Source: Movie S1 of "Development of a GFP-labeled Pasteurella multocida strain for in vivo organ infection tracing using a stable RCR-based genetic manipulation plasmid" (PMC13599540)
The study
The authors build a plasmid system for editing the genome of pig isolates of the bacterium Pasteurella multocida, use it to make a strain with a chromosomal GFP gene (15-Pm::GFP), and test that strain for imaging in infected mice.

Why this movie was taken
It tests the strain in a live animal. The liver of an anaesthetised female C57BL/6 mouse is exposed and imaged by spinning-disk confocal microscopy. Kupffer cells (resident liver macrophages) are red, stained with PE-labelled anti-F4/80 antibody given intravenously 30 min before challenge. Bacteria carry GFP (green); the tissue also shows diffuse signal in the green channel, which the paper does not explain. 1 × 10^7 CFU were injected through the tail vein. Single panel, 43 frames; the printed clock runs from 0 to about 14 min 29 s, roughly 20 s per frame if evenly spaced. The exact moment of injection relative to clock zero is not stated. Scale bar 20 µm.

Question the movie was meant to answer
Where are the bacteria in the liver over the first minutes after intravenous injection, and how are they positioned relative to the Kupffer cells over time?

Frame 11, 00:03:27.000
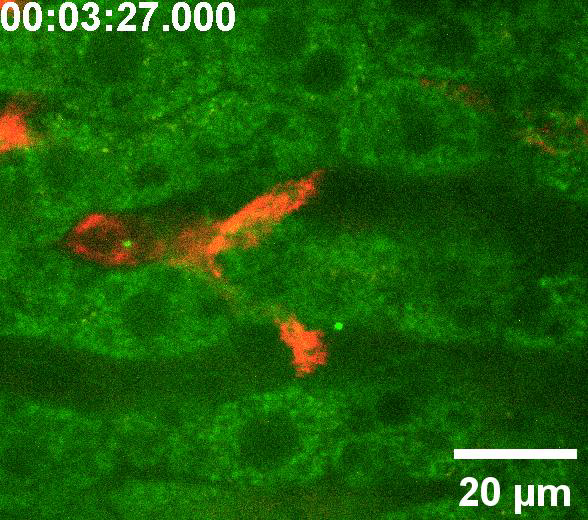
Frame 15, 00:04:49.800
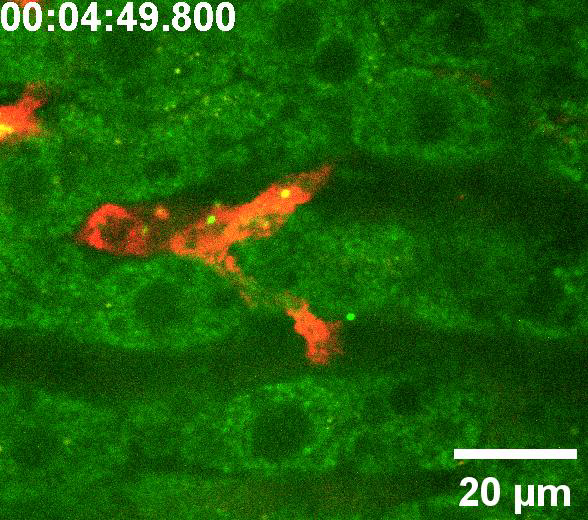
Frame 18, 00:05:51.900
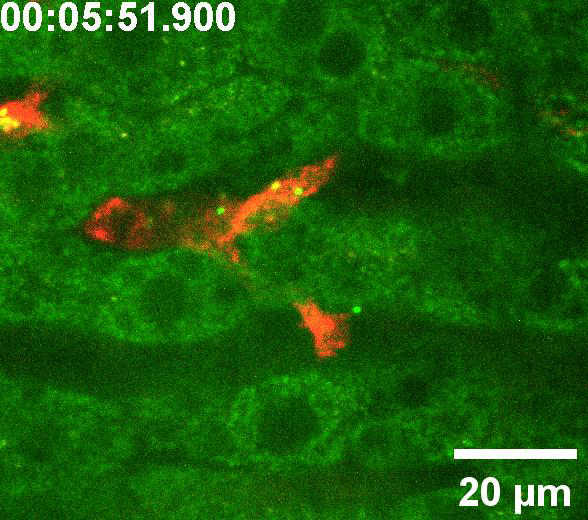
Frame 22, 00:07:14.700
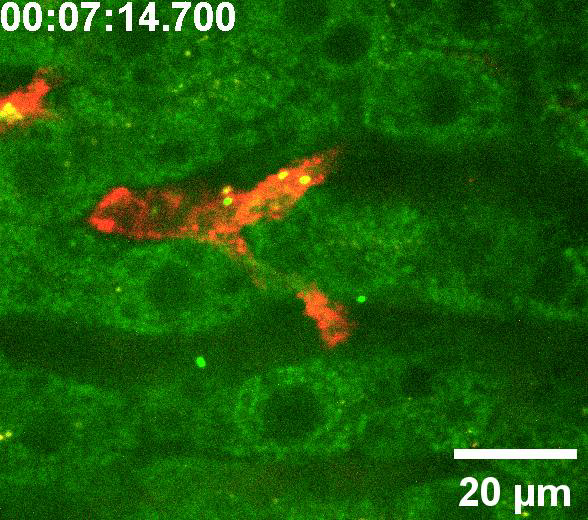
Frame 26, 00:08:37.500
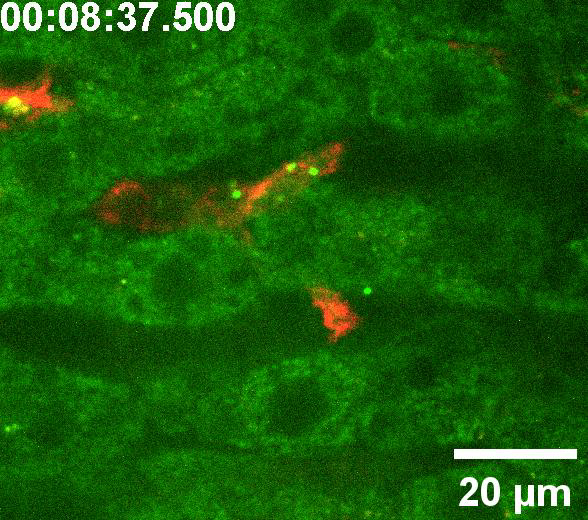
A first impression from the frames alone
One bacterium holds rigidly for about 12 min outside detectable F4/80 and is not collected. Seen: it appears at 2:25, stays bright and compact, moves only with the tissue, and remains 2-4 µm from an F4/80-positive portion that captures two other bacteria. It shows none of the pivoting of the flank bacterium on the arm. Established: Kupffer cells are the main capturing cells, and out-of-plane macrophage membrane is hard to exclude. Inference: firm endothelial adhesion, or a capture site by an F4/80-low cell. The nearby macrophage may not sense wall-bound bacteria within minutes.

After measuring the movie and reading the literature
One bacterium sticks beside, not on, a macrophage
In one movie of a living mouse liver, a single Pasteurella bacterium stayed fixed at the edge of a small blood channel for at least 12 minutes, apparently on the vessel wall rather than on the liver macrophage a few micrometres away, which held other bacteria.

Limits first: this is one bacterium in one movie, in a single optical plane, without an endothelial label. No test available here can show what holds it.

Most bacteria that stop in this liver field stop on Kupffer cells, as the authors say. One does not. It appears at 2:25 at the margin of the neighbouring sinusoid, where nothing bright was seen in the seven earlier frames, and is still there at the end, 12 min later. Its pure green colour and sudden arrival match a sliding bacterium and not the yellow hepatocyte granules.

The first reader's main observation holds. The field drifts 15 µm, yet relative to tissue the bacterium stays within 0.06 µm RMS, or 0.07-0.08 when any one registration patch is left out. Seven of seven bacteria on F4/80-positive cells move more, 0.19-0.60 µm, including 0.36 and 0.53 for the two on the neighbouring portion. The one other F4/80-free bacterium followed slid 3.1 µm in four frames and left. Against a large difference, tissue granules read 0.18-0.43 µm and left-out patches are predicted only to 0.10-0.36 µm, so the low Kupffer values are within method error. The two nearby spots are the fairest comparison.

This favours attachment to the wall (about 55%) over a hidden or faintly stained Kupffer process (about 28%) or another unlabelled cell.

Two details need correcting. The gap to the F4/80 edge is not a steady 2-4 µm: it narrows from 2.8 to 1.3-1.7 µm in frames 14-18, then reopens. I looked for a directed reach and did not find one: the edge varies as much in other directions, as expected of mobile Kupffer protrusions. So neither 'sensing' nor 'not sensing' is shown. And rotation cannot be judged on a round, near-saturated spot.

The source passages read and both supplements report only Kupffer capture; the Fig. 5C image was not available. The nearest paper opened, on Klebsiella, already describes occasional immobile bacteria on the sinusoid wall without apparent Kupffer cells, and offers the same two explanations. What is left as new is one P. multocida example, followed for 12 min with its movement measured. A hyaluronan link is conceivable, since the serogroup A capsule is hyaluronic acid and streptococci with such a capsule bind LYVE-1 on lymphatic endothelium, but it is untested.

This is a modest new case of a known kind. CD31 labelling with z-stacks, the capsule-deficient strain and Kupffer depletion would decide.

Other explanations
(1) Held on an out-of-plane or weakly stained Kupffer process, about 28%. For: one plane, patchy and fading stain; the same caveat is printed for Klebsiella; static Kupffer bodies with moving protrusions are described. Against: it does not follow the visible edge and is more fixed than 7 of 7 visible Kupffer-held spots.
(2) Held by another unlabelled object (platelet, arrested leukocyte, stellate process, narrow gap), about 13%. For: no markers. Against: no outline and no crawling seen.
(3) Autofluorescent granule or debris, about 3%. For: hepatocyte granules exist. Against: absent before frame 8, sudden arrival, pure green (R 43, G 243) like the sliding bacterium (R 31-39, G 231-246), not like yellow granules (R about 200, G about 223).
(4) Drift, focus or splice artefact, about 1%: removing any one registration patch leaves the result.
For the macrophage edge coming near and withdrawing: ordinary ruffling is favoured. Measured in all directions, the edge SD toward the spot is 0.68 µm, inside the range 0.23-0.99 of the other directions and exceeded in 2 of 11. Focus change alone is unlikely, since the area stays about 49-53 µm² through frames 12-20.

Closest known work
NEAREST: PMC9342791 (passages opened), Klebsiella intravital imaging of mouse liver with CD31 and F4/80. SAME: immobilised bacteria 'occasionally' on the vascular wall, and K2 bacteria on the sinusoid wall 'without apparent association with KCs', with the authors offering out-of-focus Kupffer cells or sporadic wall binding. DIFFERS / LEFT AS NEW: another species, an unimmunised mouse, one example followed for 12 min, and a measured difference in movement from Kupffer-held bacteria.
PMC12705745 (passages opened) cites Wang et al. 2023 Sci Transl Med, titled 'Liver macrophages and sinusoidal endothelial cells execute vaccine-elicited capture of invasive bacteria'; that paper was not opened.
PMC9525399 (passages opened): motile Kupffer protrusions and capture of particle aggregates; makes the edge excursion ordinary.
PMC4825007 (passages opened): hyaluronan capsule of group A streptococci binds LYVE-1 on lymphatic endothelium; other bacterium and vessel.
PMC7694162 (passages opened): stabilin-2/HARE clears hyaluronan in liver endothelium; bacterial binding is described for macrophages.
PMC13722319 (passages opened): review, nothing closer.
PMC9741792 (abstract opening in search only): LYVE-1 on liver sinusoidal endothelium.

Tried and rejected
Directed probing by the macrophage: not supported, because its edge varies as much in other directions. Pivoting of the spot: not measurable (round, near-saturated). Red ring around the spot as F4/80 membrane: rejected as a sharpening/compression ring around a near-saturated green object. Focus change as sole cause of the edge approach: unlikely on steady area. 'Six to ten times more fixed than Kupffer-held spots', from the first five spots: narrowed after two more spots gave 0.39 and 0.19 µm. Granules as rigid benchmark: imperfect, dim and less well localised. Flank track in a check lost its last frame; repeat in a check (6 of 7 frames). The Sci Transl Med 2023 paper could not be searched for.

